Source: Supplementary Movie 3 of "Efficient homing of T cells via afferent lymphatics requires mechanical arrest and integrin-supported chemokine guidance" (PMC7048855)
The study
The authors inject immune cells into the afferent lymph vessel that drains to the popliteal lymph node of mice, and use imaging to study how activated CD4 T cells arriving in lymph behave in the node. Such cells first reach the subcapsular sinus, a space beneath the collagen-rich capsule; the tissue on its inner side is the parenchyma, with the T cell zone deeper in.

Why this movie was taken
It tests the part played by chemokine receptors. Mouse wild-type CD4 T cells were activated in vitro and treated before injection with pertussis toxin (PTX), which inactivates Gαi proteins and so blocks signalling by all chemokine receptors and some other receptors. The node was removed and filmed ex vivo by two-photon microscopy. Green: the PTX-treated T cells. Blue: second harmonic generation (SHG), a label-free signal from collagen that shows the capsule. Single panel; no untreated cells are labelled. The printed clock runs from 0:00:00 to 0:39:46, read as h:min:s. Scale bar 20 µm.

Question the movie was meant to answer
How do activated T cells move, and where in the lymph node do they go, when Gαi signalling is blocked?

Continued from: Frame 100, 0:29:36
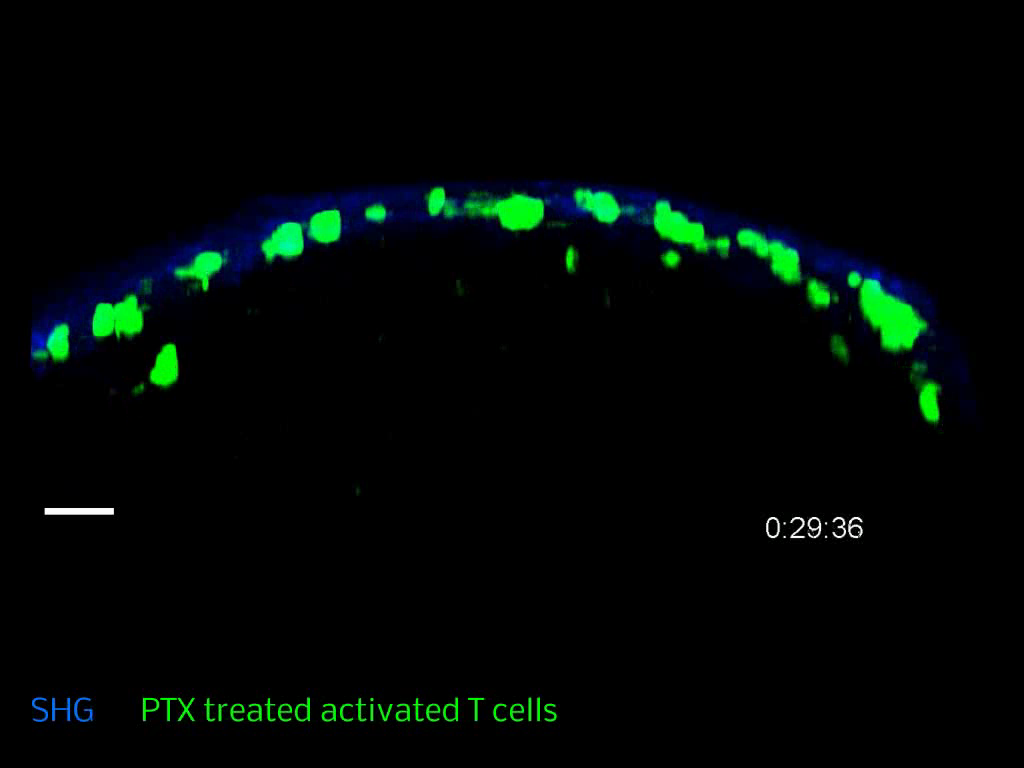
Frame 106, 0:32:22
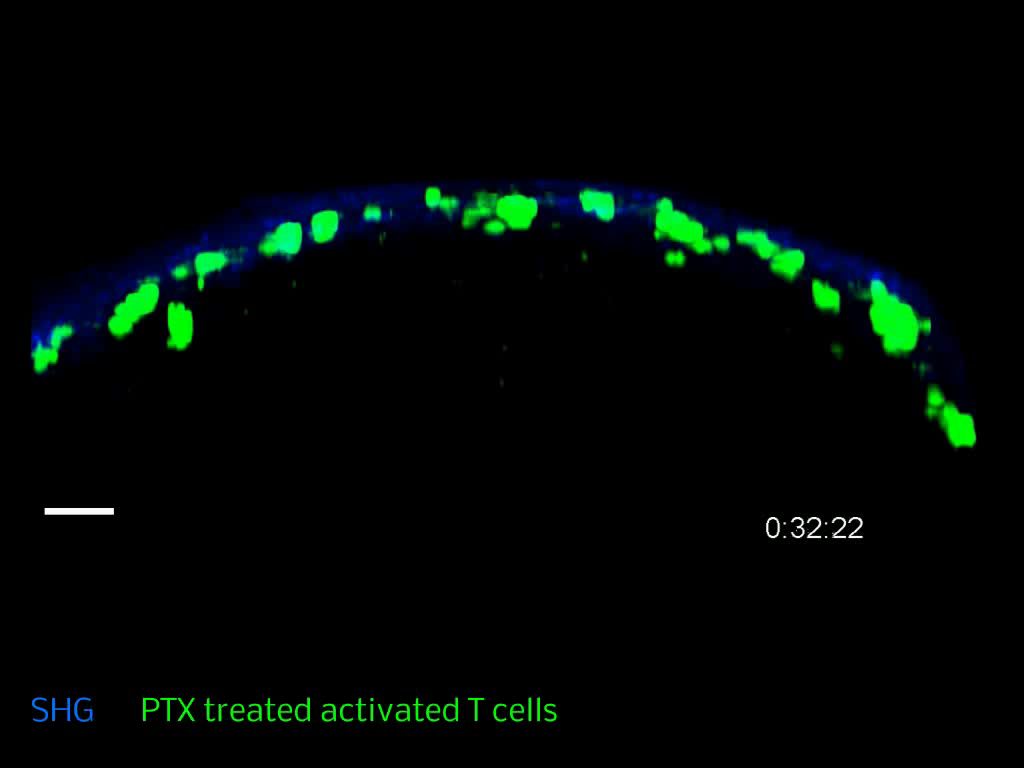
The deep T cell keeps the same polarity for a second interval, its longest run so far without Gαi input. It crawls another 12 to 13 µm at a fairly steady 4 to 7 µm/min, oblique to the capsule, and ends with only about 3 µm between it and the nearest band cell. The rear remnant detaches by 0:30:03 and fades within the next minute, while the front tapers to a point at 0:31:27 to 0:31:54 and then blunts, fitting a stable actin front with repeated rear contraction. My 0:26:49 doubt about a capsule-ward tendency was premature, though chance persistence or unlabelled stromal tracks still explain this run as well as guidance does.

The abutting band cells merge into one outline at 0:30:03, probably overlapping, then lengthen to about 18 µm along the collagen. On the opposite flank, a second body appears against the outermost cell at 0:31:27 and ends about 12 µm outward along the capsule from where that cell lay, leaving smaller pieces behind. The labelled area there more than doubles within a minute, so a second cell entering the section is likelier than one cell sliding. No band cell is seen entering the parenchyma.

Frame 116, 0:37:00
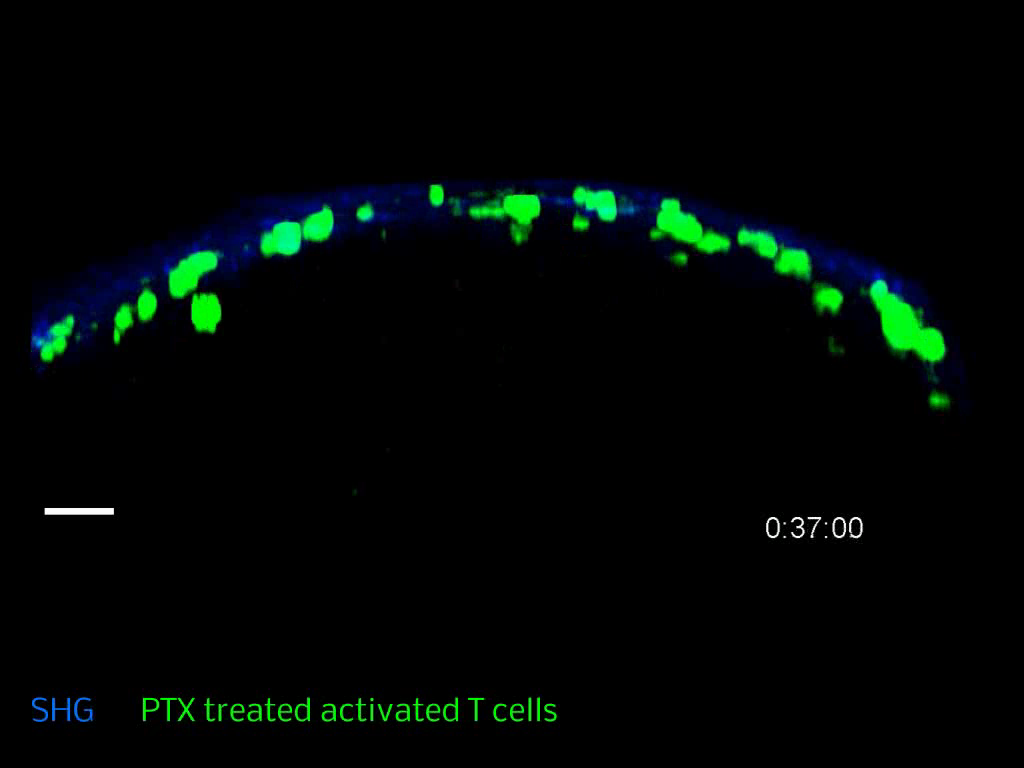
The deep T cell reaches the band under the capsule without Gαi input, but does not visibly stay attached to it. It advances about 6 to 7 µm by 0:33:18, touches band cells until about 0:36:32 with a narrow end pointing inward for part of that time, then at 0:37:00 lies rounded just beneath them, only about 1 µm clear. This fits transient contact followed by loss of polarity. Outlines fuse at 0:33:45, so a swap with a band cell is possible, and an outward crossing of the unlabelled sinus floor cannot be established.

Meanwhile the lengthened band body splits: one cell slides roughly 13 µm toward mid-band at about 6 µm/min and joins its neighbour, leaving two smaller bodies behind. Beneath mid-band another emerges from a clump at 0:33:18, detaches by 0:35:37 and has moved about 11 µm along the capsule by 0:36:04, roughly 4 µm/min, then shrinks to a remnant, probably leaving the section. A stub about 7 µm long appears under the same clump and points inward but goes no deeper. On the opposite flank, the outermost body fades within about 90 seconds, as expected if it was passing through the section, and by 0:37:00 another body has joined the outer end of the dense clump. None of these cells clearly leaves the band for the deeper parenchyma.

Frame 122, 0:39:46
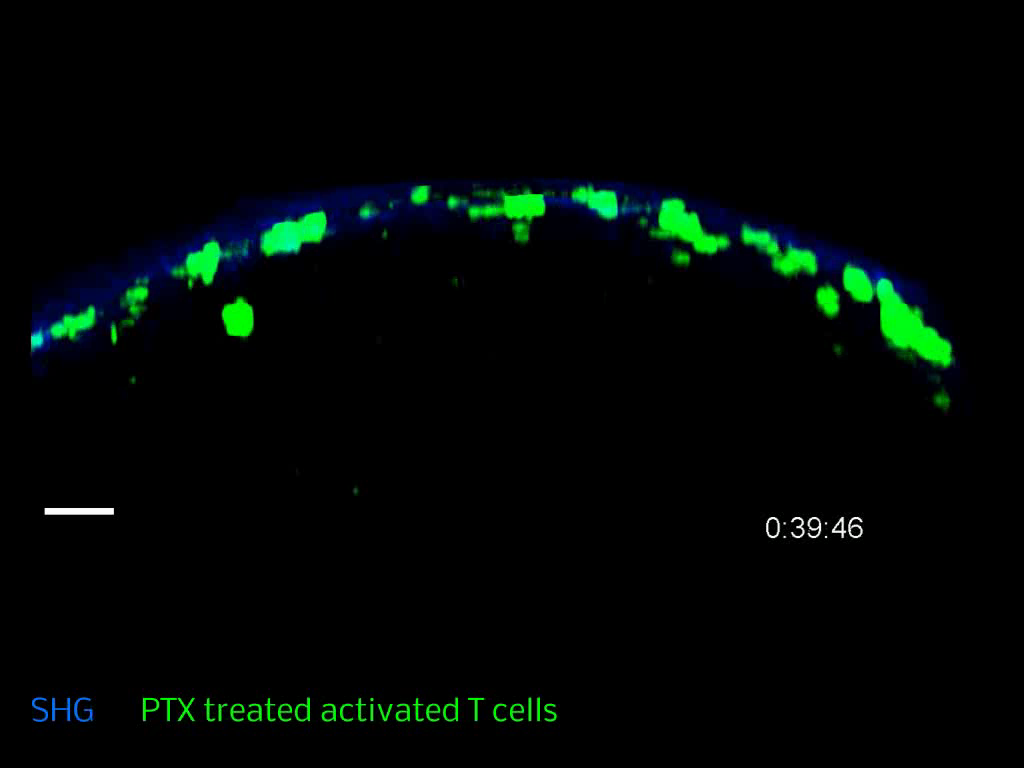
The T cell that had touched the band now backs away from it, so crawling without Gαi input brings it to the capsule region without keeping it there. It stays within about 2 µm of a band cell, sending a blunt point toward it at 0:37:27 to 0:37:55, then stretches and crawls obliquely inward, fastest at about 7 µm/min up to 0:38:23, before rounding up. It ends about 10 µm from where it lay at 0:37:00, some 5 µm deeper, with about 7 µm of clear tissue between it and the band, which weakens the case for guidance toward the capsule. If it swapped with a band cell earlier, this could be an inward departure, but its identity is uncertain.

On the opposite flank, a whole cell emerges from the clump by 0:38:23 and separates along the collagen by 0:39:18. Elsewhere two neighbours join, and two small bodies fragment, probably leaving the section. The inward-pointing stub beneath mid-band keeps its place.

After 40 minutes, most cells remain beneath the capsule despite working motility. The labelled area has fallen by about a quarter since the start, but the deeper tissue has not gained what the band lost: the share more than 20 µm from the capsule's outer face has dropped from roughly a tenth to a twentieth. The missing cells probably left the section sideways or dimmed. This suggests that efficient entry into the parenchyma needs Gαi signalling, although the movie has no untreated cells for comparison.

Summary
Lymph delivered the PTX-treated T cells to what is probably the subcapsular sinus. At 0:00:00 most lie as single cells and clumps against the inner face of the SHG-bright capsule. Their actomyosin machinery still works without Gαi input. From 0:02:46 cells separate, join and reshape, and some slide 10 µm or more along the collagen (0:21:16 to 0:23:07, and again after 0:32:22), so the band rearranges without moving inward.

One T cell already deep in the tissue shows the motility cycle most clearly. It protrudes, stretches and pulls in its rear by 0:05:33, turns by 0:10:10, reverses by 0:14:20, then makes longer runs at roughly 4 to 8 µm/min. It comes within about 3 µm of the band by 0:32:22 and touches it soon after. A cell in that place then moves away, ending about 7 µm from the band at 0:39:46, though a swap with a band cell is possible. Most cells finish where they began, under the capsule.

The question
Partly answered. With Gαi signalling blocked, activated T cells still crawl, turn and travel along the capsule, but most stay in the sinus region: the peripheral band persists at 0:00:00, 0:10:10, 0:21:16, 0:29:36 and 0:39:46. The labelled area falls by about a quarter over the movie, yet the share lying more than 20 µm from the capsule's outer face drops from roughly a tenth to a twentieth, so the missing cells did not gather deeper within view; they probably left the section or dimmed. Motility alone therefore does not produce efficient entry within 40 minutes. The inward departure after 0:37:00 is the one possible exception, and the cell's identity is uncertain.

This movie contains no untreated cells, so it cannot by itself show that Gαi loss causes the confinement. The study's companion side view of untreated activated cells gives the contrast: the tracked cells move inward on fairly straight paths, their median depth growing from about 40 to 125 µm below the capsule by about 23 minutes, although it shows tracked cells only. A companion top view shows PTX-treated cells wandering along the sinus, motion that this side view largely misses. Neither places cells here exactly relative to the unlabelled sinus floor, or identifies which receptor matters. In other work, dendritic cells lacking CCR7 enter late and nearly half stay in the sinus [PMC6120996], which makes CCR7 a good candidate.

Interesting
The deep cell alternates stalls, lobed fronts and reversals (0:08:47, 0:14:20, 0:24:58) with persistent runs (0:27:17 to 0:32:22). Rival actin fronts may compete without chemokine steering. The behaviour is clear, the mechanism a guess from one cell. Track many PTX-treated and untreated cells carrying an F-actin reporter, with stroma labelled.

That cell was already about 60 µm below the capsule when it appeared, and mostly moved outward. Rare Gαi-independent entry, incomplete PTX action or arrival by another route, such as the medullary one that naive T cells use [PMC8231499], could explain it. Confidence is low. Test PTX efficacy by chemotaxis, label sinus endothelium and image from the time of injection, including in PTX-resistant Gαi mutant cells.

One flank's clump loosens early (0:00:00 to 0:10:10), while the outermost clump beside it stays dense to 0:39:46, gaining a body at its outer end by 0:37:00 and shedding a cell around 0:38:23. Local adhesion, macrophages or narrow sinus geometry might hold it. The difference is fairly clear, the cause unknown. Label LYVE-1 and CD169, and block LFA-1.

